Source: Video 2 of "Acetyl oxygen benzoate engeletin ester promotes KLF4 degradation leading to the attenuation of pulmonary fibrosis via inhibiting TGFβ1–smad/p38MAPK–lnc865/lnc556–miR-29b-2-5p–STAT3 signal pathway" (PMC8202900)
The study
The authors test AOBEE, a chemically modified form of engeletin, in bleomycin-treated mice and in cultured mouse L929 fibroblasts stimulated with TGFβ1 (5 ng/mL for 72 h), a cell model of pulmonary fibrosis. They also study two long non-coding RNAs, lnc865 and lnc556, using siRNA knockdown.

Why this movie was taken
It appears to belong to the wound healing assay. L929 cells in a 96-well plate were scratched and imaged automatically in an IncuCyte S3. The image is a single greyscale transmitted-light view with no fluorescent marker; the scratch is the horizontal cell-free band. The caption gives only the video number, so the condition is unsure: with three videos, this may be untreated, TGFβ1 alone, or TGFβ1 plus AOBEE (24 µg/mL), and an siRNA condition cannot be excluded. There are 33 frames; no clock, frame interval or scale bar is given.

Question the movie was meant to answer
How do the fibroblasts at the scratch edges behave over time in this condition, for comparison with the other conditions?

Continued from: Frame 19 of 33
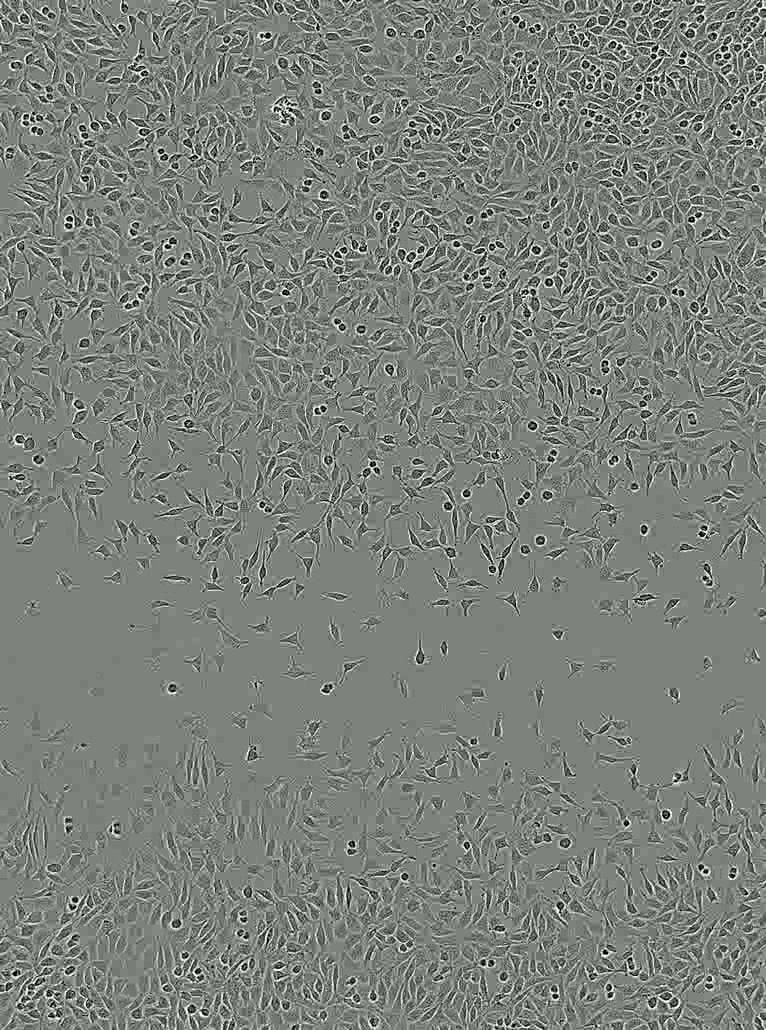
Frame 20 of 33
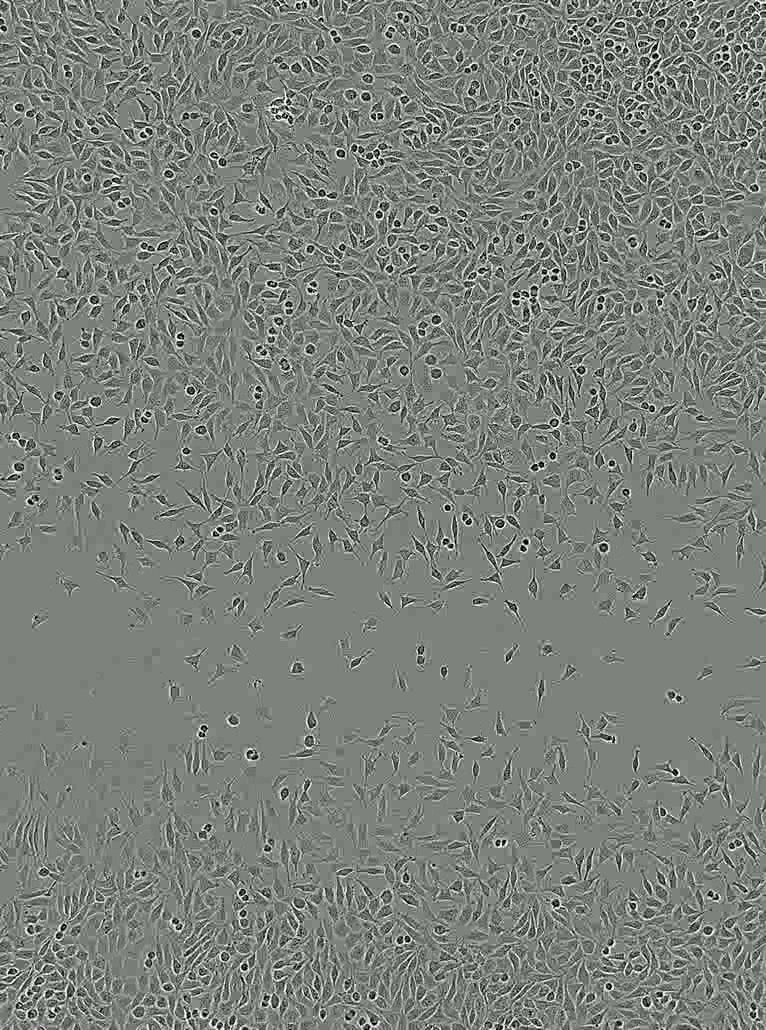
The fibroblasts are filling the wound largely by dividing inside it during this interval. About twenty round cells or pairs lie in the former gap, close to the number of cells gained there in one frame interval, while both margins gain little. In the centre, a lone cell with a rounded body and one thin tail becomes a tight pair, and an angular cell further along the gap does the same, so rounding and cleavage can fit largely within one frame interval. Ahead of the lower margin toward the wider end, several neighbouring spread or angular cells become round bodies or pairs. They may share recent ancestry and so divide at similar times, but chance clustering is also possible.

The round gap cell seen earlier near this end gives way to what look like two small spread cells, again favouring mitosis.

In the upper sheet, many round pairs have respread, while a new cluster of about half a dozen round bodies appears where mostly separate cells lay, probably several divisions close together. The granular clump left by the giant cell persists in place without respreading, which favours dying or poorly attached bodies there.

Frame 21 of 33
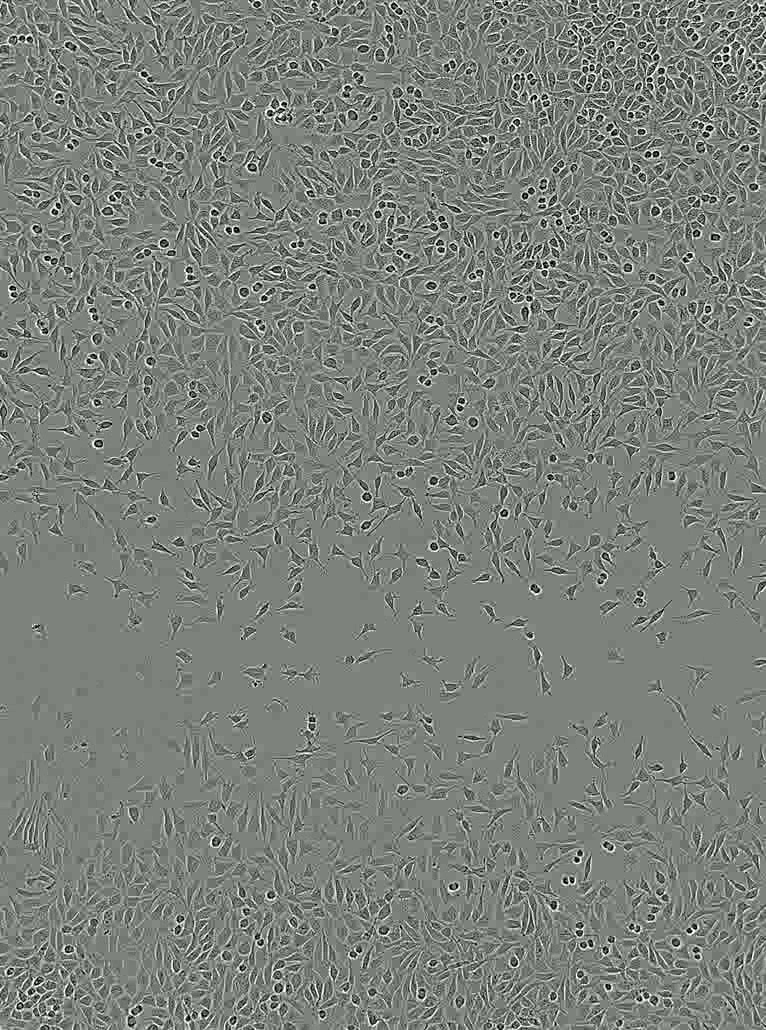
The fibroblasts that rounded inside the wound are now respreading, so the last interval's divisions are turning into new crawling cells. In the centre, the tight pair is replaced by two separate angular cells close by, and the pair further along the gap gives way to elongated, pointed cells. Ahead of the lower margin toward the wider end, most round bodies have also flattened, while an angular neighbour of one becomes a new tight pair. Daughters probably rebuild adhesions and polarise within about one frame interval, but settle near their birthplace, so the centre gains cells while the margins gain little. A short string of cells nearly crosses the gap, but an earlier one proved transient.

In the upper sheet, the cluster of round bodies near the granular clump has been largely replaced by spread cells, which fits division for most of them. New round pairs appear deeper in the sheet and closer to the wound. The clump itself stays put and unspread, still favouring dying or poorly attached bodies.

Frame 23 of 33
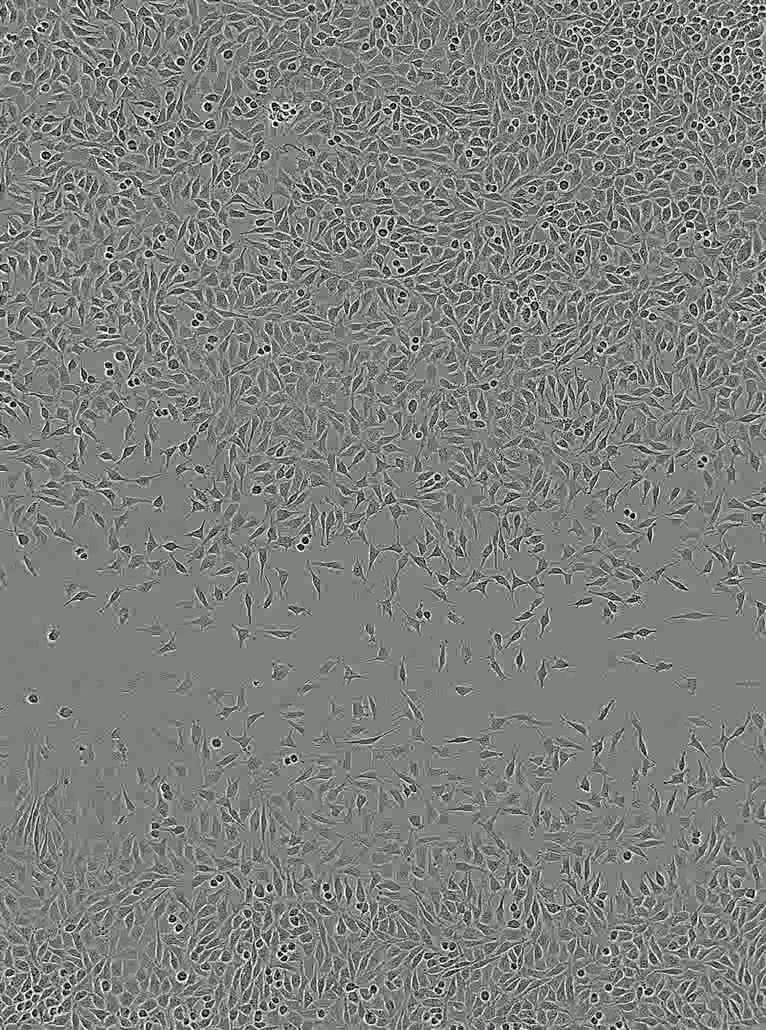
The fibroblasts are turning another round of divisions into spread cells, and the two fronts now overlap loosely across much of the wound. Along the lower front, a scatter of round cells and pairs at frame 22 has largely given way to spread or elongated cells by frame 23, and the tight pair of frame 21 has gone the same way. Cells ahead of the upper margin also respread. The short string across the gap has loosened into separate cells, so the centre is filling with dispersing individuals and still has no stable bridge.

The widest end of the wound stays the most open, with roughly half as many cells in its centre as elsewhere, some of them round. Its edges have come as far as the others but started farther apart, and sparse seeding there probably leaves fewer cells to divide.

In the upper sheet near this end, round pairs are fewer at frame 23 and spread cells are packed more tightly. Crowding may be slowing division, but a chance lull is equally possible. The granular clump remains unspread, still favouring dying or poorly attached bodies.

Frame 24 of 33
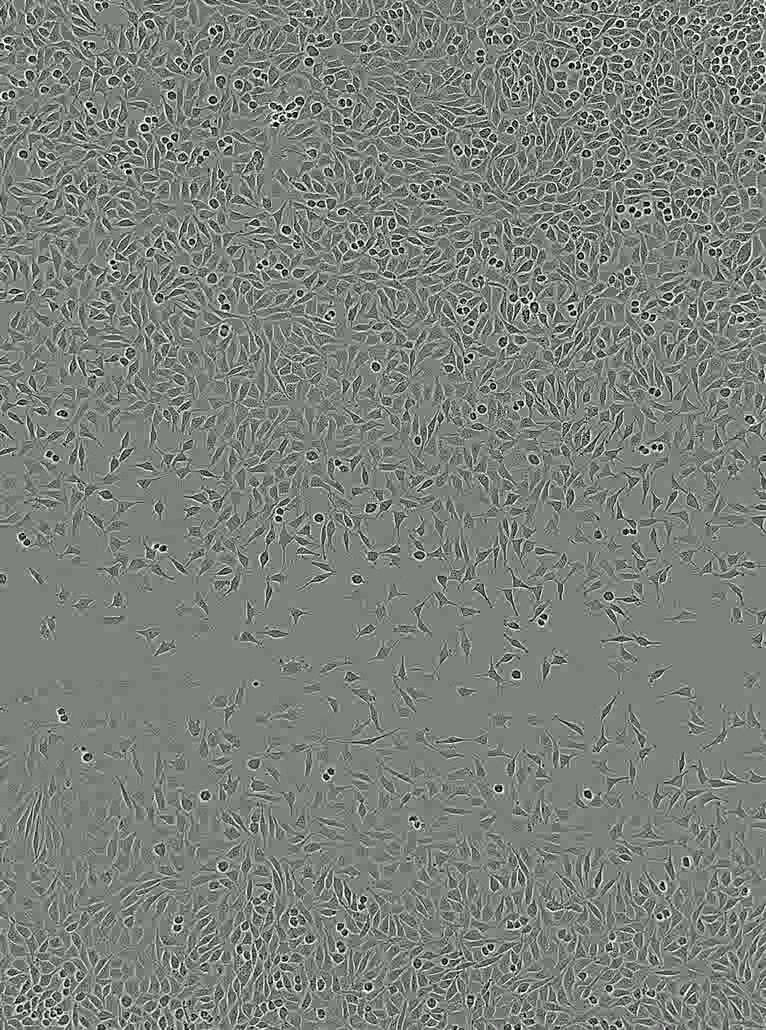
The fibroblasts show a local burst of division behind the upper margin, while the wound keeps gaining single cells. In the dense upper sheet, a row of about eight to ten round bodies, many in tight pairs, appears where mostly spread cells lay one frame earlier. Closer to the wound, two neighbouring pairs form side by side, perhaps daughters of related cells. Round pairs also return to the upper sheet near the wide end, so the lull at frame 23 was probably chance or timing, and crowding has not stopped the cycle. Over the whole field round cells are only slightly more numerous than before, so this is not a synchronous wave.

At the wide end, one isolated round gap cell gives way to a tight pair, and another to small spread cells nearby. Division is therefore seeding even this sparse region, whose centre fills noticeably in this interval. Several new round cells dot the centre and lower front, probably entering mitosis and briefly pausing their crawling.

Not every cluster turns over: one group of round bodies in the upper sheet stays in place, and the granular clump remains unspread though looser, so poor attachment or death is still likely for some.

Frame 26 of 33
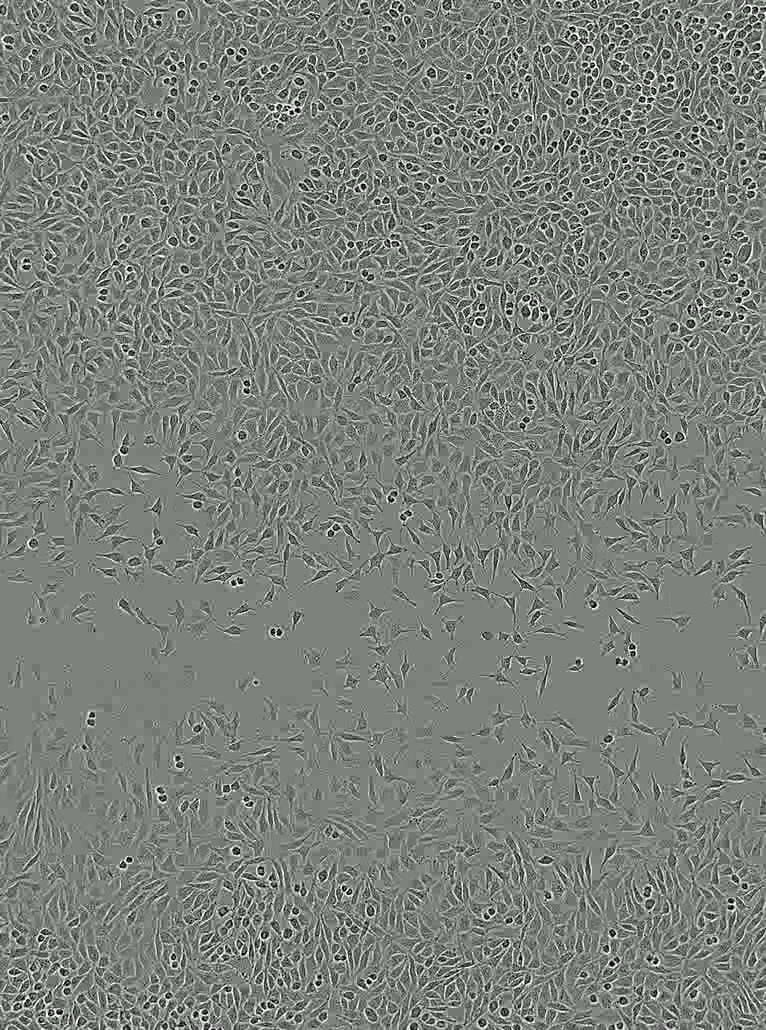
The fibroblasts complete much of the last division burst, and its daughters become sheet cells while new divisions start in and beside the wound. In the dense upper sheet, the row of round bodies seen at frame 24 is replaced at frame 25 by short, flattened cells packed together, and these remain spread at frame 26, so most were mitotic and regained adhesions quickly even in a crowd.

In the gap, several round cells and pairs at frame 25 give way mostly to spread cells, while two touching pairs appear where spread cells lay, perhaps related cells dividing almost together. At the wide end, several pairs now dot the lower front and others the upper front. Both edges there also fill a little, so this longer distance is being covered partly by local proliferation, though the centre remains sparse.

The stationary cluster in the upper sheet is now a compact, rounded group that still has not spread. It is more likely cells piled together or poorly attached than one prolonged mitosis. The granular clump also persists.

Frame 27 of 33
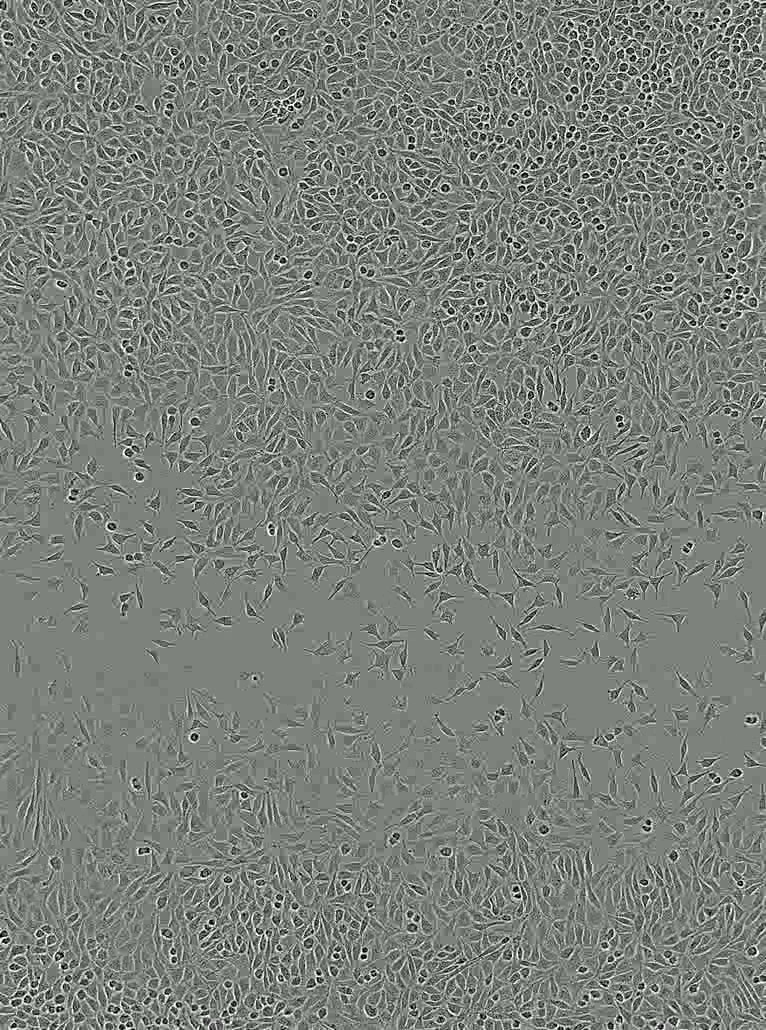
The fibroblasts turn most of the latest divisions in the wound into separate crawlers, while the fronts themselves gain little. In the centre, a tight pair toward the wide end is replaced by two elongated cells lying side by side, and the touching pairs farther along the gap give way to angular, spread cells. Most pairs along the lower front at that end have also respread. New round cells and pairs appear at the upper front there and in a few places near the lower front, so division is continuing at both edges. The centre is better seeded, but its cells still point in mixed directions.

At the upper front, a spread cell at frame 26 gives way to a compact, granular body at frame 27, which looks unlike mitosis and may be a dying cell.

In the upper sheet, the stationary compact group has loosened, with fewer round bodies and more angular cells around it. This weakens my earlier reading of poorly attached cells: many were probably viable, slow to respread in the crowd. The old granular clump by the small bare patch still holds rounded bodies, so poor attachment or death remains possible there.

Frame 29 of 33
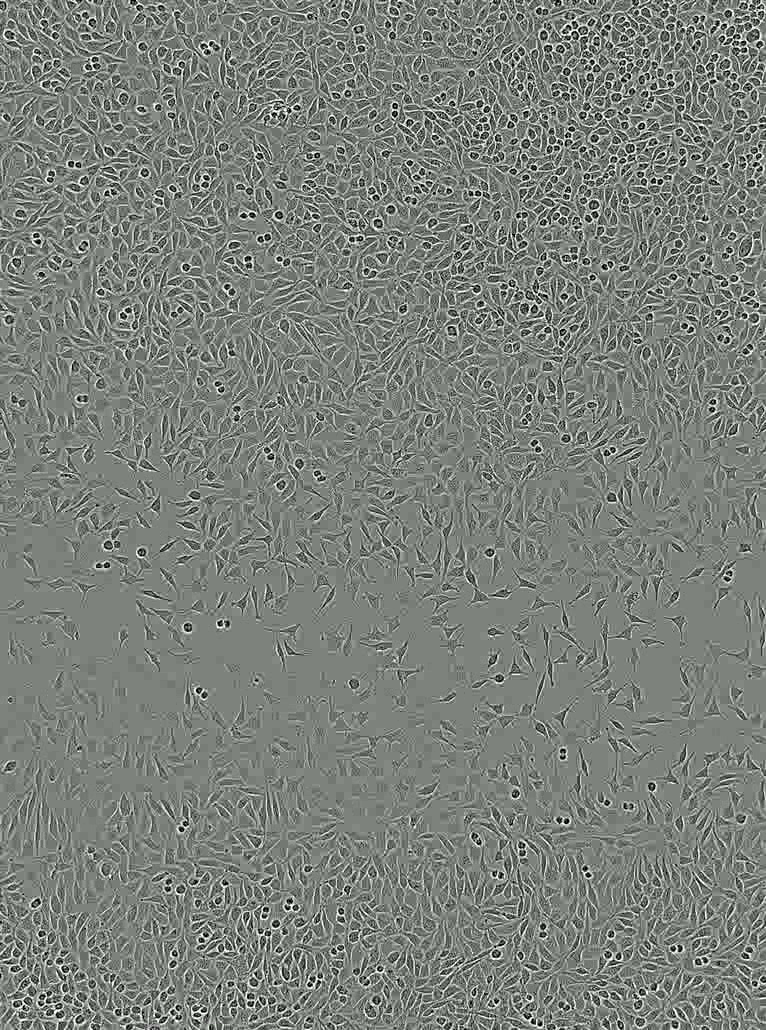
The fibroblasts keep dividing in the wound and the sheets, and the centre gains about a quarter more cells over two frames, although faint cells are easier to see here than at frame 27. At the wide end, a round pair and a neighbouring round cell appear ahead of the upper front where only spread cells lay, and another pair forms toward the lower front. That region is therefore still producing its own colonisers. In the centre, the tight cluster of frame 27 has respread by frame 28, and other gap cells then round up, probably entering mitosis.

Along the lower front in the narrower half, several cells round together at frame 28. By frame 29 some have flattened, while pairs have appeared nearby. The upper sheet also gains round pairs, even where cells are packed, so neighbour contact has not visibly stopped proliferation, although some persistent round cells there may be slow to respread.

The old granular clump by the bare patch looks more finely granular than at frame 27 and still does not spread, and the granular body at the upper front also persists. Both fit local death of single cells. Gap cells still point in mixed directions, so weak inward bias probably continues to slow closure.

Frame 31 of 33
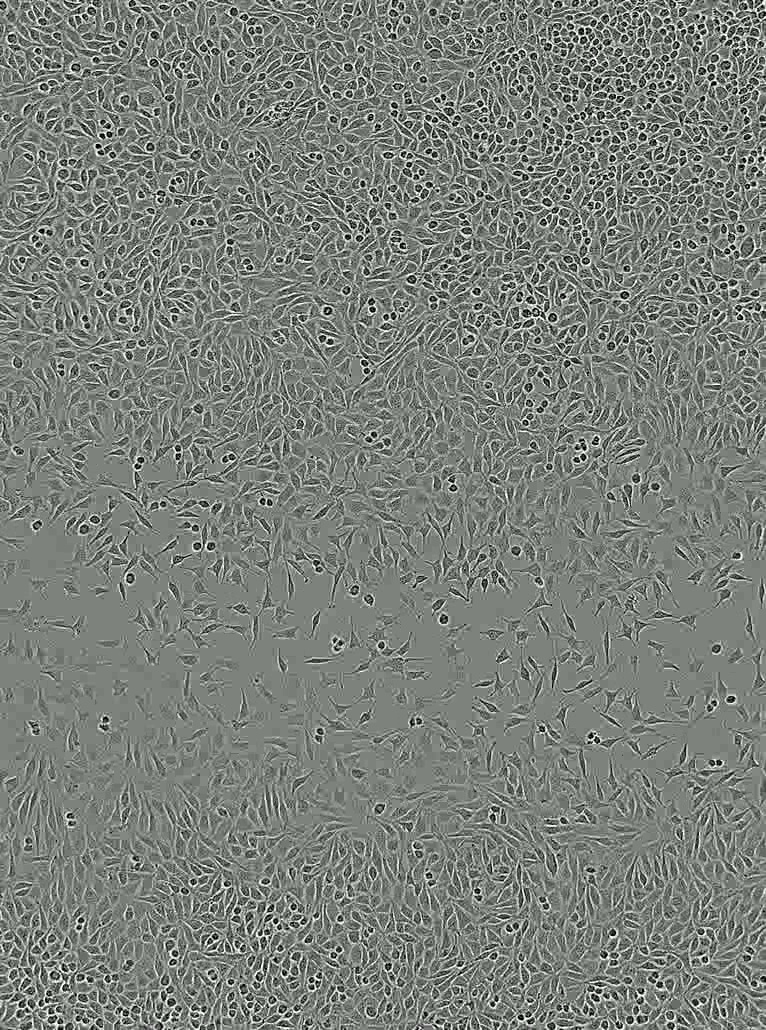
The fibroblasts divide more widely inside the wound: about thirty round cells or pairs lie in the former gap, against about twenty at frame 29, although this frame's sharper contrast may exaggerate the rise. Many cells are therefore briefly rounded while the centre hardly gains cells. At the wide end, the upper-front pairs of frame 29 give way mostly to spread cells, and a larger crop of round cells and pairs appears there by frame 31, in a region that was once sparse. Cells in the centre and along the lower front round up too, so the seeded cells are now a dividing population of their own.

In the narrower half, a group of about seven round bodies ahead of the upper front at frame 30 is replaced by angular cells at frame 31, again fitting rapid respreading. Nearby, about six round bodies gather where a pair and spread cells lay, probably several divisions together, beside elongated cells that hardly move. In the centre, one large spread cell is replaced by three touching round bodies, perhaps a multipolar division of an abnormal cell.

The granular clump in the upper sheet persists, still favouring death there. The centre remains patchy, with cells pointing in mixed directions.

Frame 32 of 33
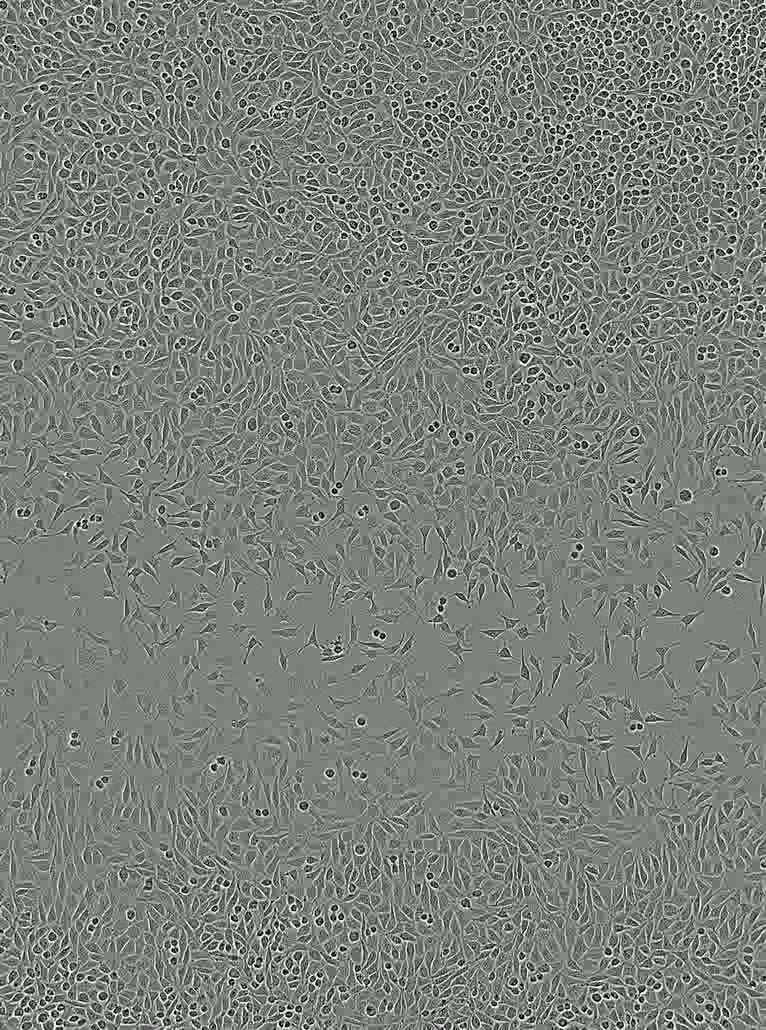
The fibroblasts go on dividing at nearly the same rate as at frame 31, but in different places: earlier daughters respread while new cells round up. In the narrower half, the group of about six round bodies near the upper front is reduced to one tight pair among spread cells, which supports the reading of several divisions together. The neighbouring elongated cells stay in place but fan apart slightly, so they remain attached without much net migration.

Farther back in that sheet, two pairs form side by side where cells were spread, perhaps related cells dividing in near synchrony. At the wide end, many round cells ahead of the upper front give way to spread, pointed cells, while new round cells and pairs appear toward the lower front. The three touching round bodies in the central gap are reduced to one round body beside small, ragged ones, so that abnormal division may be failing, or some of its products dying.

The wound still gains cells, but the centre remains patchy, with individuals at mixed angles, so local proliferation continues to fill it without forming a joined front.

